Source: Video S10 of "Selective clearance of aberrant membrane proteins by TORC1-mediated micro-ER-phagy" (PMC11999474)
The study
The authors use budding yeast to ask what happens to misfolded or excess membrane proteins of the endoplasmic reticulum (ER) when cells are put under different stresses, including nutritional stress mimicked by the drug rapamycin.

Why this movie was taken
To follow the membrane of the lysosome (called the vacuole in yeast) at better time and space resolution, using one laser. The cells are doa10Δ atg1Δ mutants, which lack an ER quality-control ubiquitin ligase and a core macro-autophagy protein, and they express the misfolded ER protein Deg1-Vma12-GFP. They had about 30 min of rapamycin. Magenta is FM4-64, which labels the vacuolar membrane; GFP is not shown in the frames supplied. This appears to be a close-up 3D view of one vacuole. Z-stacks were taken every 2.5 s with 0.25 µm sections; no clock is printed. Scale bar 2 µm. A white arrowhead was added by the authors in some frames.

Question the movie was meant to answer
Does the shape of the vacuolar membrane change over time after rapamycin, and if so how, where and how fast?

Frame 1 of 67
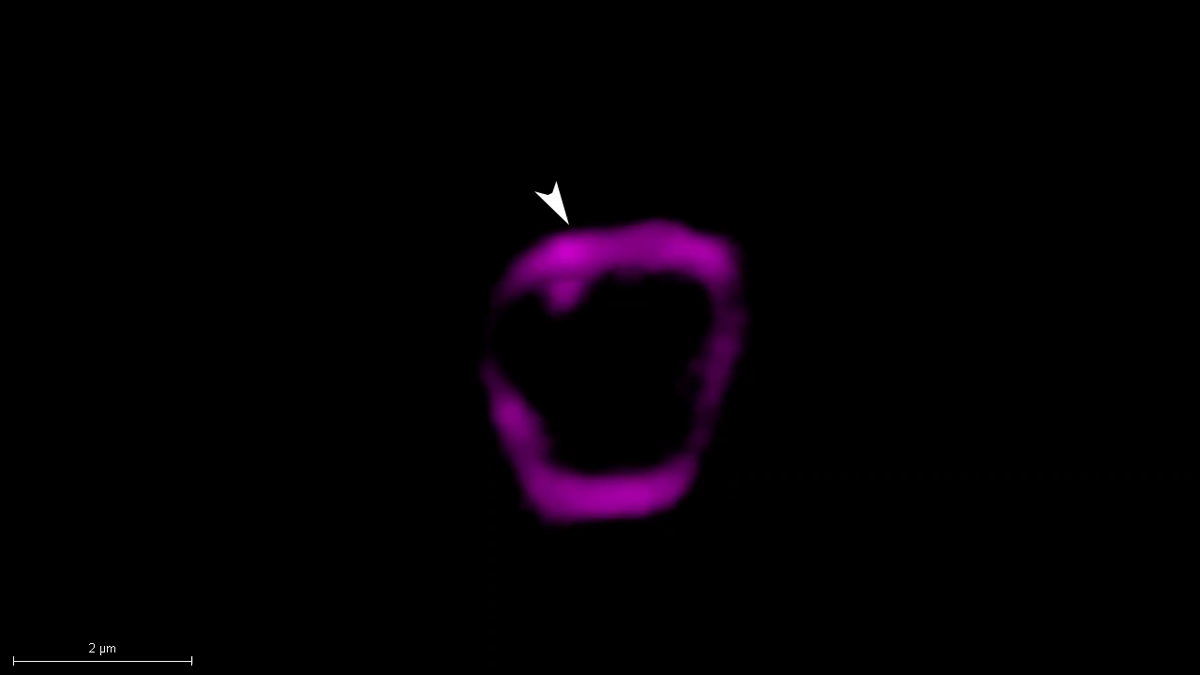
The yeast vacuole is an acidic, hydrolase-filled compartment that breaks down proteins and membranes delivered to it. Its limiting membrane carries FM4-64, a lipophilic dye that reaches it by endocytosis, so the signal shows where this membrane lies but not what it carries. Rapamycin inhibits TORC1, mimicking nutrient shortage and promoting degradation. Without Atg1, the cell cannot start normal macroautophagy, and without Doa10 it lacks a ubiquitin ligase that marks misfolded ER proteins for the proteasome. That leaves open whether the vacuole takes in material directly by folding its own membrane inward, as in microautophagy. In another yeast study, microautophagic loss of vacuolar membrane proteins after TORC1 inactivation needed ESCRT proteins [PMC7542719].

After about 30 min of rapamycin, this vacuole is one large compartment, roughly 3 µm across, with a dark lumen free of obvious labelled vesicles. Its outline is angular rather than round, suggesting a membrane that is slack or pressed by neighbouring organelles. At the arrowhead, the membrane is brighter and a knob reaches about 0.3 µm into the lumen past the inner edge of the rim, still joined to it. This is probably an early invagination, though a fold or an attached vesicle could look similar. The faint stretch of rim nearby probably reflects weak signal rather than rupture. One frame cannot show whether the knob is growing.

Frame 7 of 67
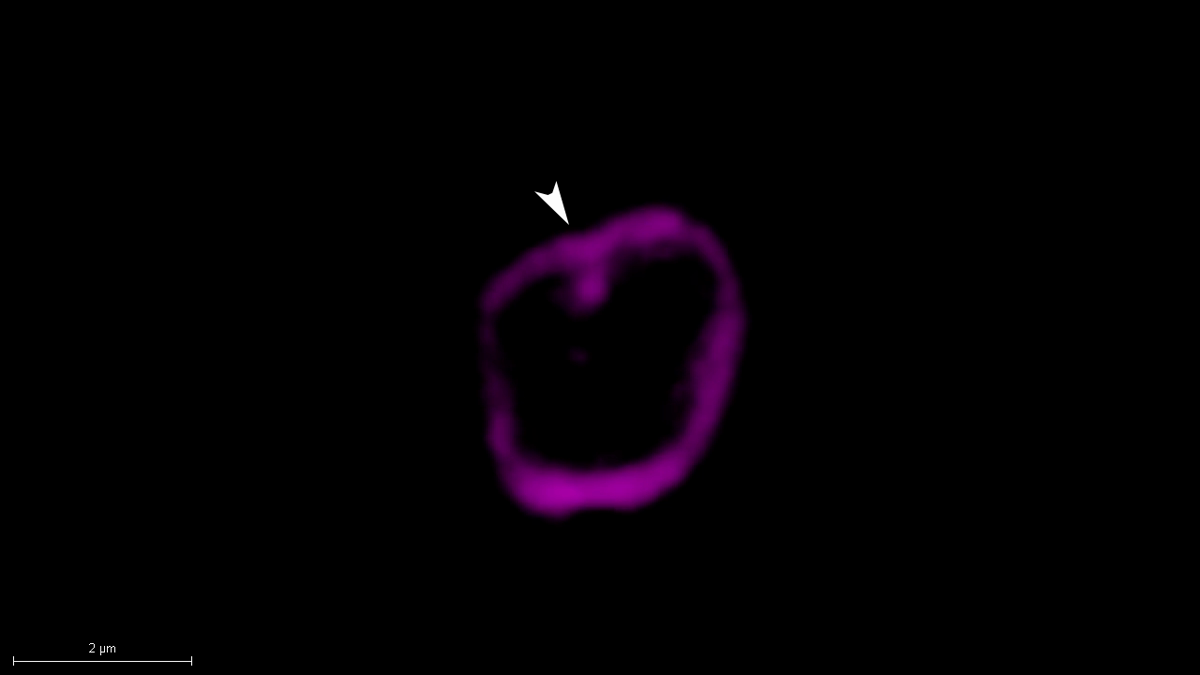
The vacuolar membrane keeps its inward fold, and the free part of the fold becomes longer and slimmer within seconds. The first image appears to be held for three frames, so the interval is probably only about 5 s at one volume per 2.5 s. The knob first slides about 0.3 µm along the roof and broadens into a stub continuous with the rim. It then stands out as a nearly parallel-sided stalk about 0.4 µm wide with a rounded tip, while the outer membrane dips above it. This favours a true invagination over a vesicle resting on the membrane, though a fold seen at a changing angle remains possible.

The fold now reaches about 0.5 µm past the inner edge of the rim, up from about 0.3 µm. Its tip stays about 0.65 µm from the middle of the rim, however, and the rim around it has thinned and dimmed, so it has become better separated from the wall rather than clearly pushed deeper. The slimmer base could be early neck formation, but scission is not visible.

The rest of the vacuole also changes shape, one shoulder bulging outward, as expected of slack membrane. The faint rim stretch is now continuous, arguing against rupture. The tiny lumenal speck is too faint to call a released vesicle.

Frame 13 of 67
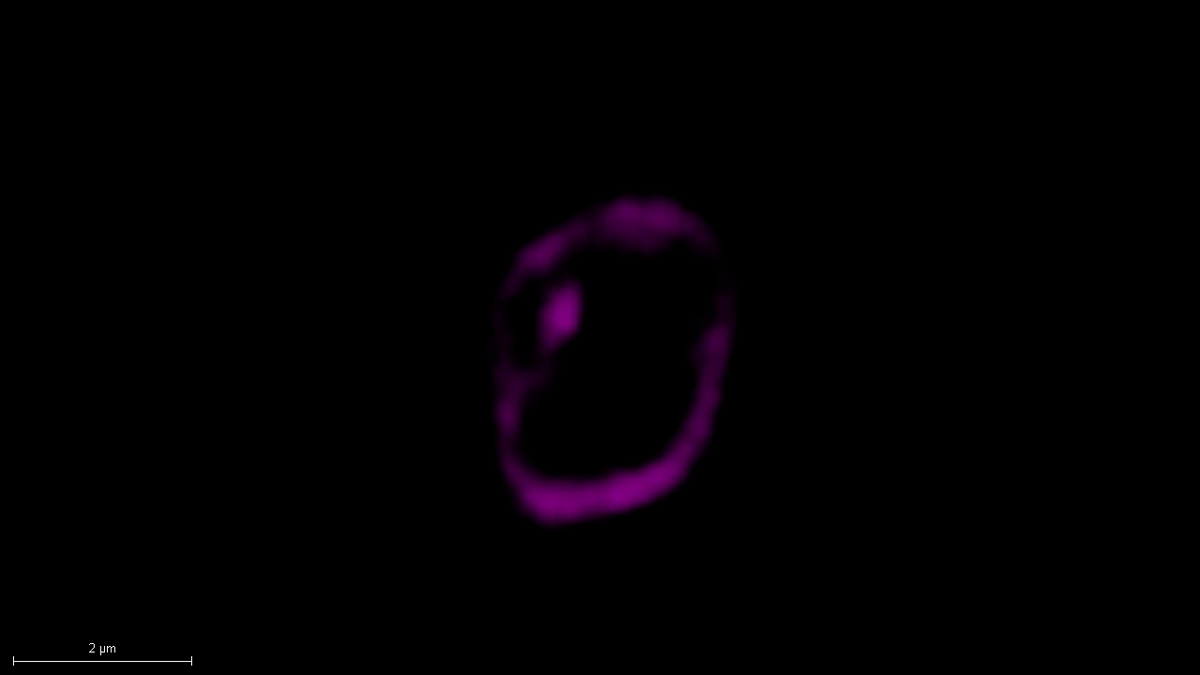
The vacuolar membrane's invagination has lost its visible link to the rim, as expected if the neck has narrowed or been cut. Over about 5 s (two volumes), the knob becomes an elongated body roughly 0.7 µm long with a dark gap above it, while the dip in the outer membrane flattens as though a pull on it were released. The body then shifts about 0.3 µm toward the side wall and looks brighter and thicker as much of the rim dims, so it has probably turned or moved within the imaged depth.

Scission is possible but unproven. A second inward thickening appears on the side wall, then thins to a faint strand reaching toward the body's lower end. The two could be parts of one curved tube or fold, still attached there or out of view, or the strand could be a separate fold. The earlier lumenal speck is no longer visible. Nothing here shows whether ESCRT proteins act or what cargo is carried.

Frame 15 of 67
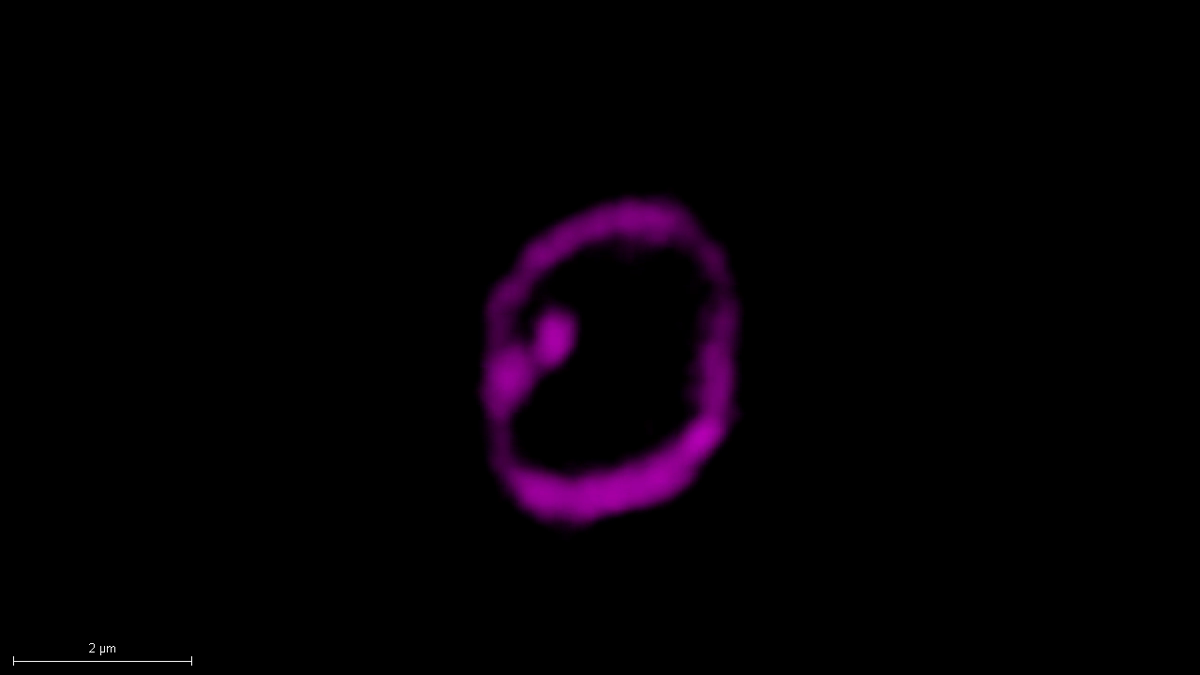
The invaginated membrane now appears joined to the side wall of the vacuole, which weakens the case that it had been cut free. Over about 2.5 s (one volume), the body moves roughly 0.25 µm toward the side wall's inward thickening. The faint strand there is replaced by a bright patch of wall, with a short, dimmer bridge to the body's lower end. One explanation is a single curved tube or fold rooted in the side wall, its neck having tilted into view. The other is a released vesicle that has drifted against the wall, since blur could bridge a gap of about 0.2 µm.

The membrane where the knob first joined is now a smooth, continuous arc, so that link has not visibly re-formed. The whole rim has brightened along with the body, so the gain is probably focus or depth rather than added membrane. The vacuole also looks rounder as its side wall bows slightly outward, showing that its membrane remains flexible.

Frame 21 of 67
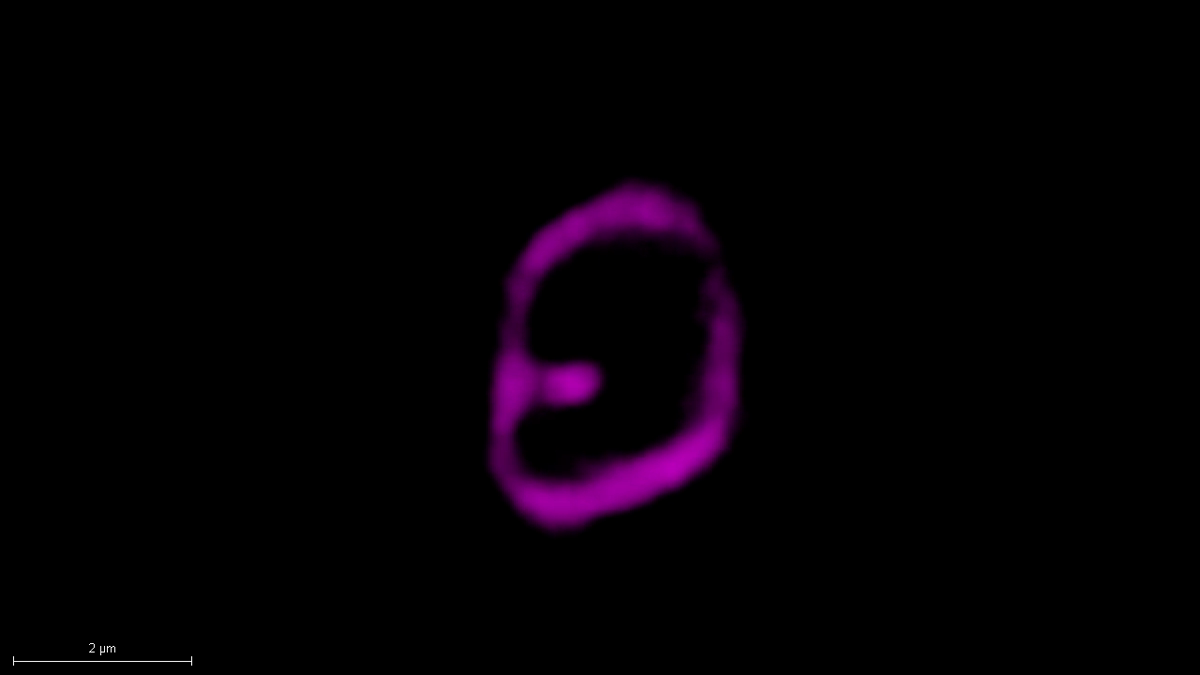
The vacuolar membrane now carries a stalked invagination that pivots about its base on the side wall. Over about 5 s (two volumes), the body swings from pointing obliquely along the wall to standing almost perpendicular to it. It turns roughly 40°, mostly in the first step, while its centre stays about 0.6–0.7 µm from the bright wall patch. A freely drifting vesicle would not be expected to hold that distance, so a tether is more likely, and the scission I considered at frame 13 now looks unlikely.

The wall also flares into the stalk from both sides, as at the mouth of an infolding, and the dimmer neck persists. If it is open, the interior still holds cytosol. A vesicle stuck to the wall remains possible.

The swing probably reflects passive motion of a flexible neck or turning of the vacuole; the body has not clearly grown. The side wall flattens above the base, so the vacuole becomes more angular again.

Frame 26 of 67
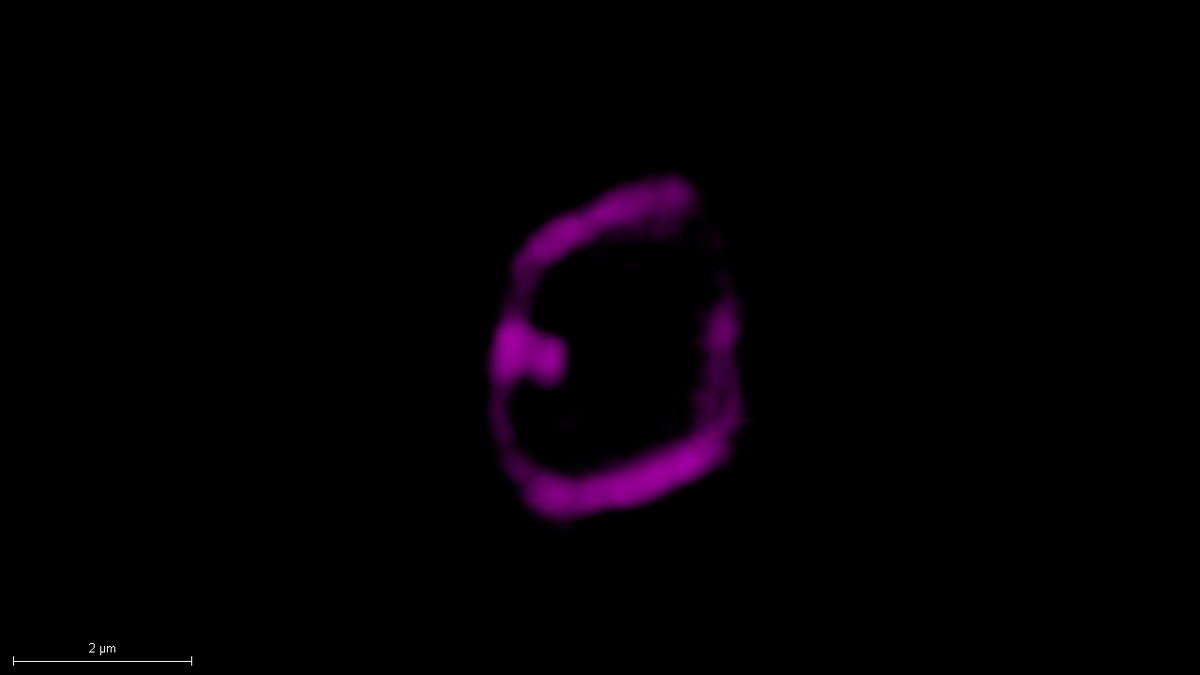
The vacuole's invagination draws back toward its base instead of lengthening or pinching off. Over about 5 s (two volumes), it first keeps its length but becomes dumbbell-shaped, with a flared wall base, a thin continuous waist and a blunt head. This supports a stalked infolding over a vesicle stuck to the wall. In the second step, the head's centre moves from about 0.65 to 0.45 µm from the wall patch, so the near-constant distance I used as evidence for a tether no longer holds. The wall patch itself travels about 0.5 µm along the side wall toward the roof over the two steps. The rest of the vacuole does not turn with it, so the fold's base seems able to move within the membrane.

The neck may have partly flattened back into the vacuolar membrane, as a slack, unscissioned fold can do, or tilted in depth so that it looks shorter. The brighter, more compact wall patch fits either gathered membrane or overlap. A notch still separates head and wall, but scission is not visible.

The opposite upper rim fades almost completely, yet the vacuole does not collapse, so rupture is unlikely.

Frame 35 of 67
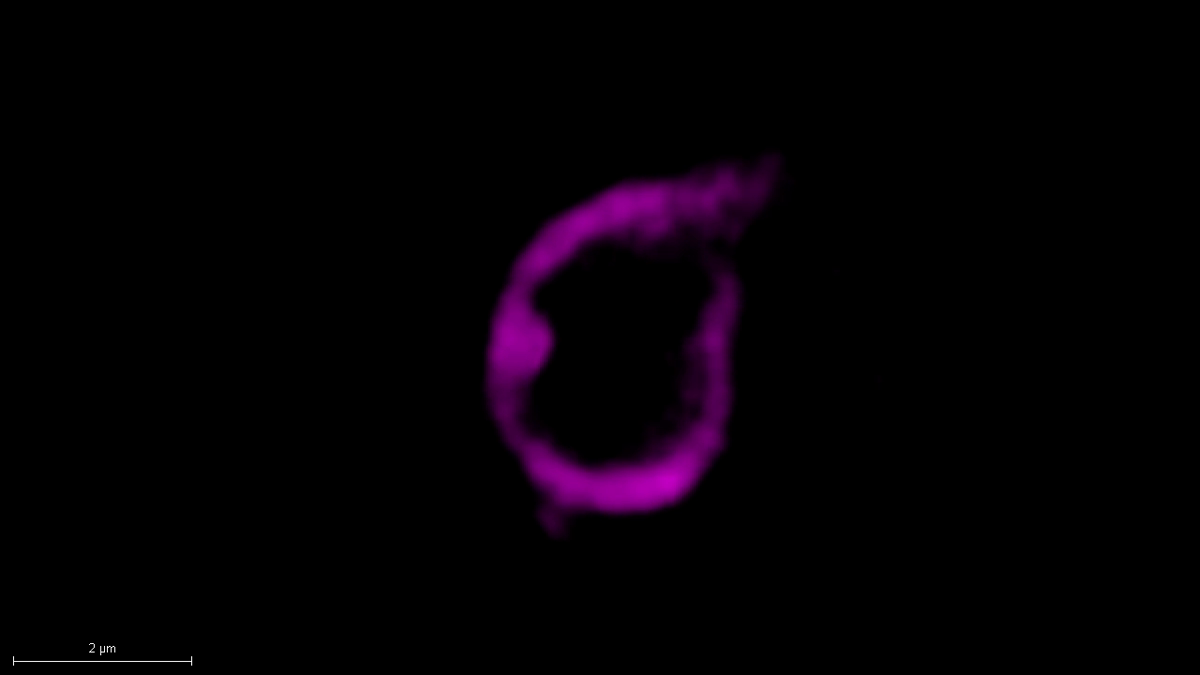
The vacuolar invagination becomes a broad, low bump on the side wall and still releases no visible vesicle. Over about 7.5 s (three volumes), its base first slides a further 0.3 µm toward the roof as the head tilts obliquely. The head then merges with the wall patch, which lies farther from the roof again, and the notch between them disappears. The bump now reaches only about 0.3 µm past the inner rim, down from about 0.4 µm. This fits a slack fold relaxing back into the vacuolar membrane, with its neck widening rather than narrowing. The alternative is that the stalk has turned toward or away from the viewer, so that head and base overlap.

The opposite wall briefly buckles too. Over two volumes it kinks about 0.2 µm toward the lumen, with a thickened, pointed crest, and is nearly flat again by the third. Inward bending is therefore not confined to the bright fold, but this second one is shallow and reverses within about 5 s. That suits slack membrane or a push from a neighbouring organelle better than uptake.

The empty lumen gives no support for completed microautophagic uptake here. A faint tail now extends outward from the upper rim, with a smaller nub below. These could be membrane extensions or neighbouring labelled organelles, but the whole rim has brightened too, so a depth or signal change may simply have revealed them.

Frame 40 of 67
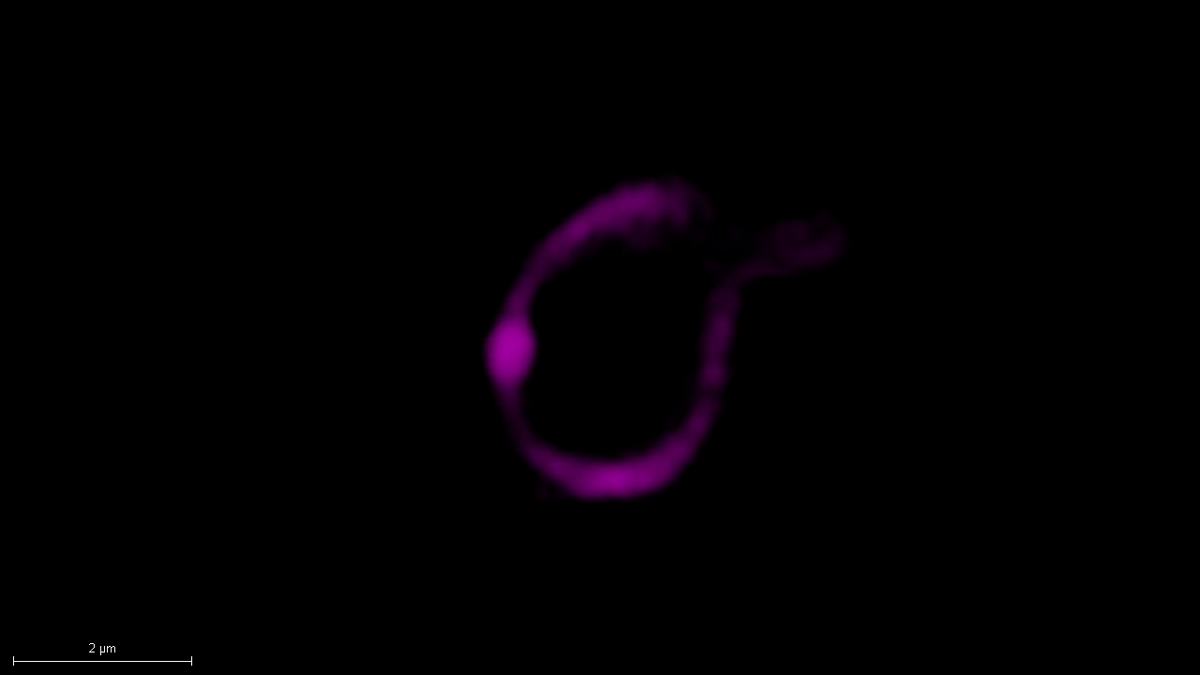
The vacuole's invagination settles into the plane of its side wall, and no vesicle is seen leaving. Over about 5 s (two volumes), the bump first lies along the wall with a small overhanging lower lip, then becomes a compact oval about 0.8 by 0.5 µm that bulges slightly on both sides of the rim. The oval stays bright while the surrounding membrane thins and dims, so excess membrane is still gathered there. That weakens my frame 35 reading of a fold relaxing with a widening neck. The fold has more likely laid down against the wall or turned end-on, though an attached vesicle or endosome would look similar.

At the upper corner, the tail swings sideways, mostly in the first step, and the roof and opposite wall briefly both run into it. This favours a flexible vacuolar extension over a separate organelle. The roof link then fades along with most of the rim while the vacuole keeps its shape, so signal loss is likelier than rupture.

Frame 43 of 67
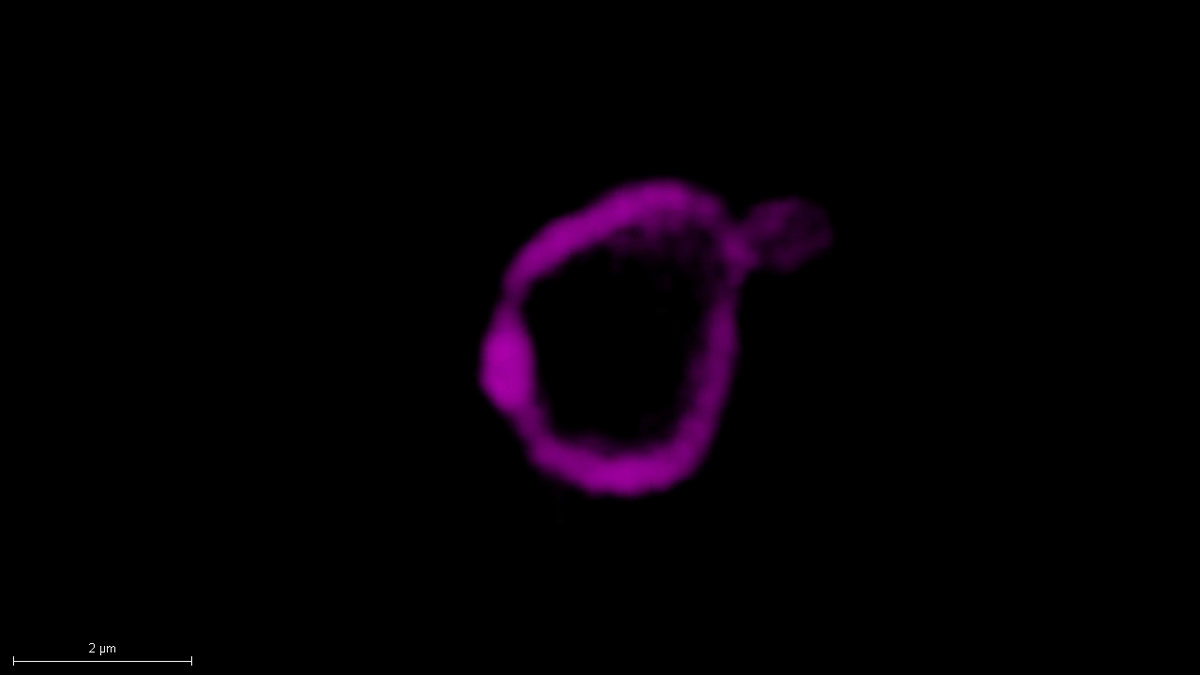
The vacuolar membrane keeps its gathered patch on the side wall, still with no released vesicle in the lumen. Over about 2.5 s (probably one volume), the oval lengthens along the wall to about 1 µm and its centre slides roughly 0.2 µm along the rim. It now barely bulges into the lumen and tapers into the wall above and below. This fits a fold lying flat and spreading within a fluid membrane, though overall brightening exaggerates its size and an endosome attached outside remains possible.

At the upper corner, the faint tail now looks like a rounded lobe nearly 1 µm across, with a dimmer centre and a narrow junction to the vacuole. It is probably a membrane-bound compartment: either a lobe of this vacuole or a small neighbouring vacuole touching it, so my flexible-extension reading is less secure. The roof is continuous again, supporting signal loss over rupture. The faint haze inside that corner probably marks membrane sloping through depth.

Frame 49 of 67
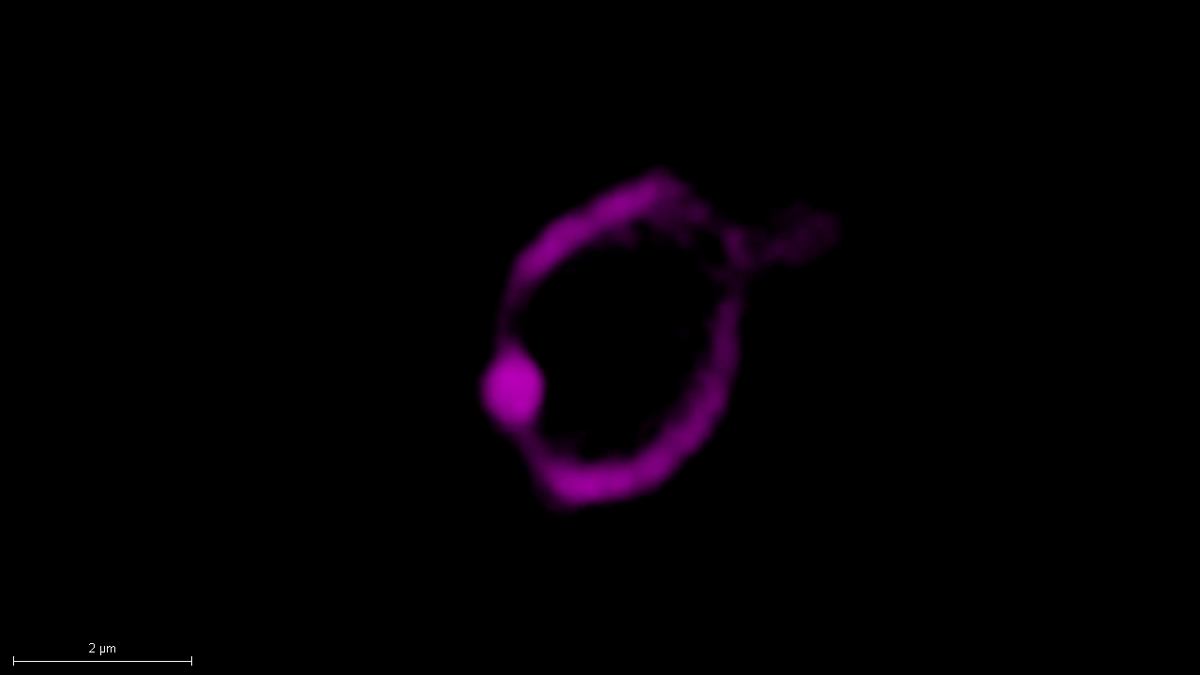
The vacuolar membrane gathers its side-wall patch into a rounder, more compact body, which contradicts my frame 43 reading of a fold spreading flat. Over about 5 s (two volumes), the patch first slides roughly 0.2 µm farther along the wall, still elongated. It then shortens from about 1 µm to 0.8 µm and widens to about 0.7 µm. The body now bulges on both sides of the wall and joins it by thin, faint strands. Because it brightens while much of the rim dims, focus alone is an unlikely cause.

Membrane may be bunching again, or the same fold may be turning end-on, hiding its stalk. An endosome or vesicle stuck to the wall would look much the same. The lumen still holds no clear released vesicle.

The vacuole also grows more angular, with the roof drawn to a peak, so its membrane remains deformable. The lobe at the upper corner briefly shows a brighter border around a dimmer centre, as a membrane-bound compartment should, then fades without visibly separating.

